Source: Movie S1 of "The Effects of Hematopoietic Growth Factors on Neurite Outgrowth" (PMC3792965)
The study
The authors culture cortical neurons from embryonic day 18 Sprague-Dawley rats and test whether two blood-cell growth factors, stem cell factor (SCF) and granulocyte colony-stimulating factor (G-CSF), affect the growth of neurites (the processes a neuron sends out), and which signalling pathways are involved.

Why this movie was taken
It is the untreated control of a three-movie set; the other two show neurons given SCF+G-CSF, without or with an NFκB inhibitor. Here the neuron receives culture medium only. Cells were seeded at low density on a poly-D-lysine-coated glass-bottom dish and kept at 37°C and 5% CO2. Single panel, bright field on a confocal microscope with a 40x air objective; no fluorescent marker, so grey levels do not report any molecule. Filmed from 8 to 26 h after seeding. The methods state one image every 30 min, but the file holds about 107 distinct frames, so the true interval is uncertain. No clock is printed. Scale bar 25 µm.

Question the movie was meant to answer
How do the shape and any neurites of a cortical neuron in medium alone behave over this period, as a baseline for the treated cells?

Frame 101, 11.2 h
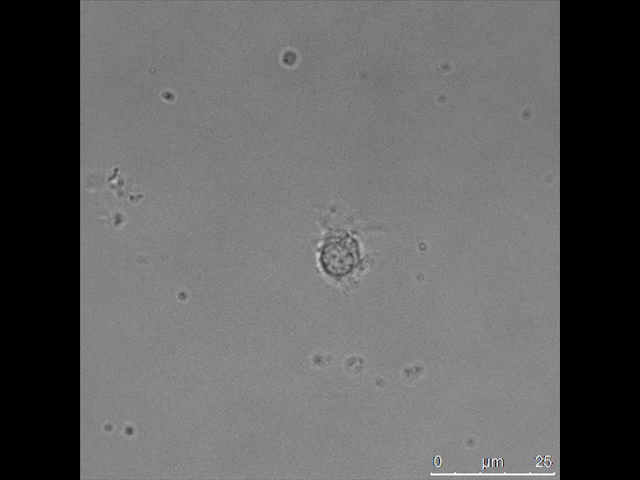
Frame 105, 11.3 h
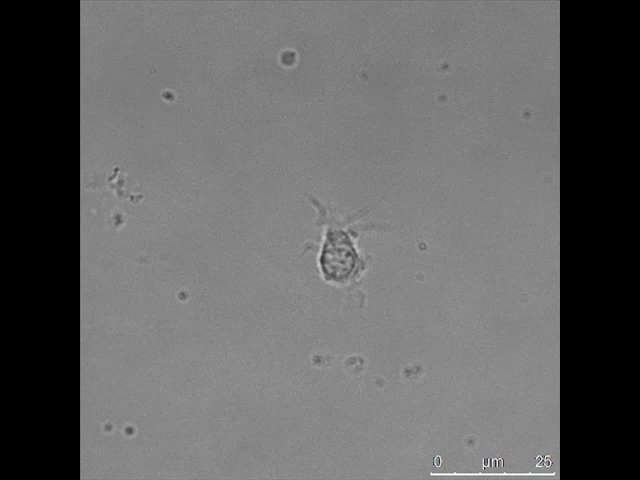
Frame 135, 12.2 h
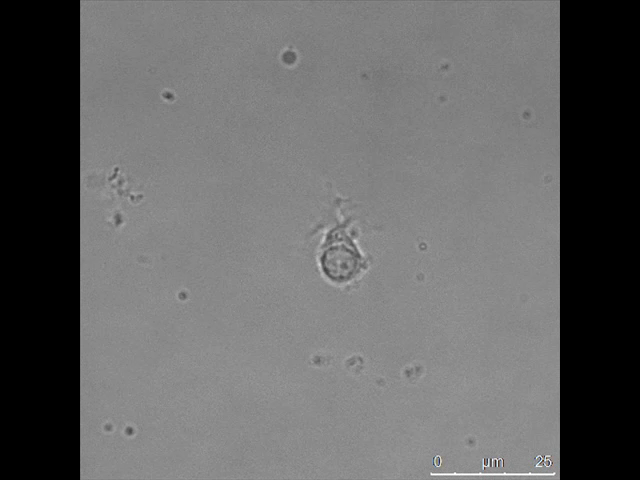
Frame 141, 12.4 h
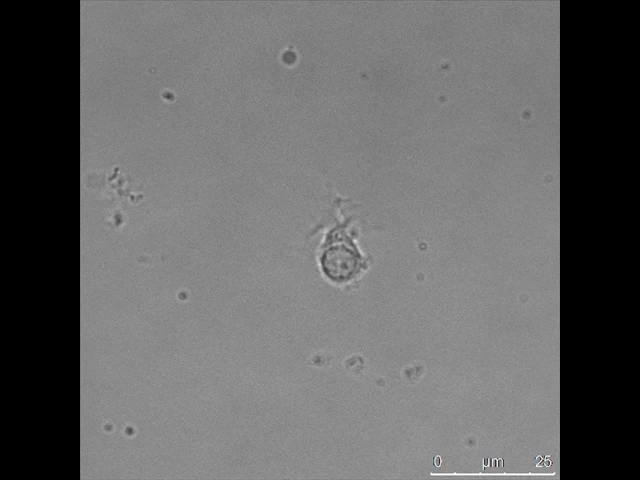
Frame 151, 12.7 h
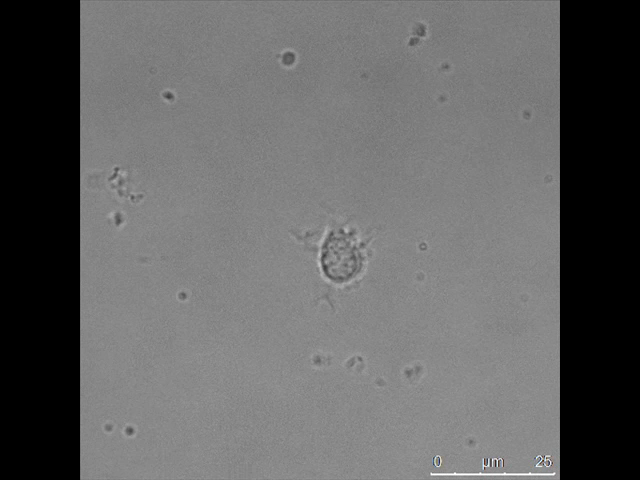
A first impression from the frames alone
Dark structures repeatedly appear detached from the soma, suggesting a large, nearly invisible lamella. Frames: dark or branched structures lie beyond the soma with little or no visible link: a spindle-shaped flap at 10.6 h, a forked filament at 12.7 h, a lower process dark only at its tip at 16.2 h, a branched figure at 19.3 h and a kinked ridge at 23.4 h. At 18.3 h a filament bends almost at a right angle, and at 23.9 h filaments run tangentially to the soma, as a sheet edge would. A veil is visible there at 24.1-24.5 h. Knowledge: flat lamellae give little bright-field contrast, while folds and ruffles stand out. Inference: the cell may hold a broad, thin sheet for much of the movie, so many 'processes' could be its folds, ribs or margin. Bright-field neurite counts and lengths would then partly score sheet folding.

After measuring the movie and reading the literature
Seemingly detached specks are faintly joined neuronal protrusions
In one untreated young rat neuron, 36 of 38 dark bits that seem to lie free beside the cell are joined to it by faint signal, so they are outer parts of its own protrusions; small sheet-like patches come and go, but a large lasting invisible sheet is neither shown nor excluded.

The movie follows one embryonic rat cortical neuron in plain medium. The first reader saw dark flecks and forks apparently free of the cell body and proposed a large, nearly invisible membrane sheet.

The limit comes first. There is no membrane label, and a smooth flat sheet may be invisible in bright field, so the deciding test cannot be run.

The file holds 39 distinct pictures. The dark structures are real, but mostly not detached. Of 38 high-contrast pieces at least 1 µm from the soma, 36 connect to it through faint, above-noise signal. Blur could fake this, so I pasted copies of the pieces at other angles: 8 of 120 linked. Beyond 3 µm the contrast is clean, 12 of 13 real pieces against 0 of 75 copies; nearer than that, up to 18% of links could be false. Along a straight line to the soma only 28 of 38 link, so some join through neighbouring structures. Fixed debris in Movie S3 links in 0 of 26.

Is the faint part a sheet? The evidence is mixed. Compared with empty areas at the same distance, 18 of 29 pictures have textured space between the dark parts, including four of seven pictures the reader named. Well clear of any dark structure this drops to 7 of 20, and the 19.3 h, 12.7 h and 23.9 h pictures are empty or nearly so. Half of the ridge pixels point outward and 16% run along a rim, although three pictures, including the reader's 23.9 h example, are rim-like. Small veils that come and go between thin processes fit best (about 75%). A large lasting sheet is less likely but open (about 20%).

The two treated cells also show separated pieces: 72% linked in S2, where debris was not removed, and 9 of 9 moving pieces in S3. The feature is therefore not peculiar to this control.

The paper reports changing direction, extension and retraction. Figure 6 shows this cell's broad forked processes without comment on sheets. Stained assays support its outgrowth claim separately; whether its live-imaging lengths were affected is untested. That young cortical neurons make lamellipodia and filopodia before neurites is already in print, nearest in PMC6549137.

Verdict: real dark structures, mostly misread as detached; ordinary protrusions with intermittent veil-like texture. What remains is a caution about tracing such cells in bright field.

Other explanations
1. Large, long-lived, near-invisible lamella whose folds and rim are the 'processes' (about 20%; raised from 10% after). For: above-noise space in 18 of 29 images; f421 63%, f75 58%, f255 49%, f481 41%; smooth arcs at f481 and patch at f511; tangential lines at f495. Against: texture falls to 0-2% in f181, f301, f331, f345, f361; only 16% of ridge pixels tangential; visible footprint overlap 0.19 between consecutive images, though that cannot test an invisible rim.
2. Drifting or stuck debris (about 2%). For: 2 of 38 pieces unlinked. Against: 36 of 38 linked; no fixed positions; S3 debris 0 of 26 linked.
3. Focus change deepening gaps (contributor, not sole cause). For: soma rim contrast falls at f315-f331 and f555. Against: gaps also occur with a sharp rim. No z-stack, so not testable further.
4. Soma halo, blur or compression making false links. For: 8 of 45 pasted pieces link at gaps <15 px. Against: 0 of 75 at >=15 px, where 12 of 13 real pieces link.

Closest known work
Nearest: PMC6549137 (passages opened): embryonic cortical neurons extend lamellipodia and filopodia at stage 1; veils and actin ribs are discussed. Same: cell type, stage, sheets with ribs. Differs: labelled and CIP4/FBP17-manipulated cells; nothing on apparent detachment in bright field.
PMC11391768 (opened): stage 1 cortical neurons form filopodia and lamellipodia; no gap claim.
PMC5800654 (opened): sheet-like lamellipodia precede neurites in hippocampal neurons.
PMC7567399 (opened): thin neuronal processes are lost in noise in holography until noise is lowered; different optics.
PMC8534876 (opened): review; filopodial and lamellipodial protrusion, soma-born waves.
PMC3737352, PMC5741660: search results only, not opened.
Left as new: only the count in this cell of apparent detachments and their faint links, a caution about bright-field tracing; no new biology shown.

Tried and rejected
Broad contrast map: could bridge gaps by blur; replaced by a finer filter. First null: sampled real processes; replaced. Empty-point null: too easy, because empty points lack blur skirts; pasted-copy control added. Between-structure test not matched for soma distance: repeated with matching. S3 raw link rate of 26% was static debris: 9 of 9 once removed. S3 ridge direction includes that debris and is not used. My first report said the space was at background in most reader-named images; a check shows 4 of 7 are textured, so that was narrowed.

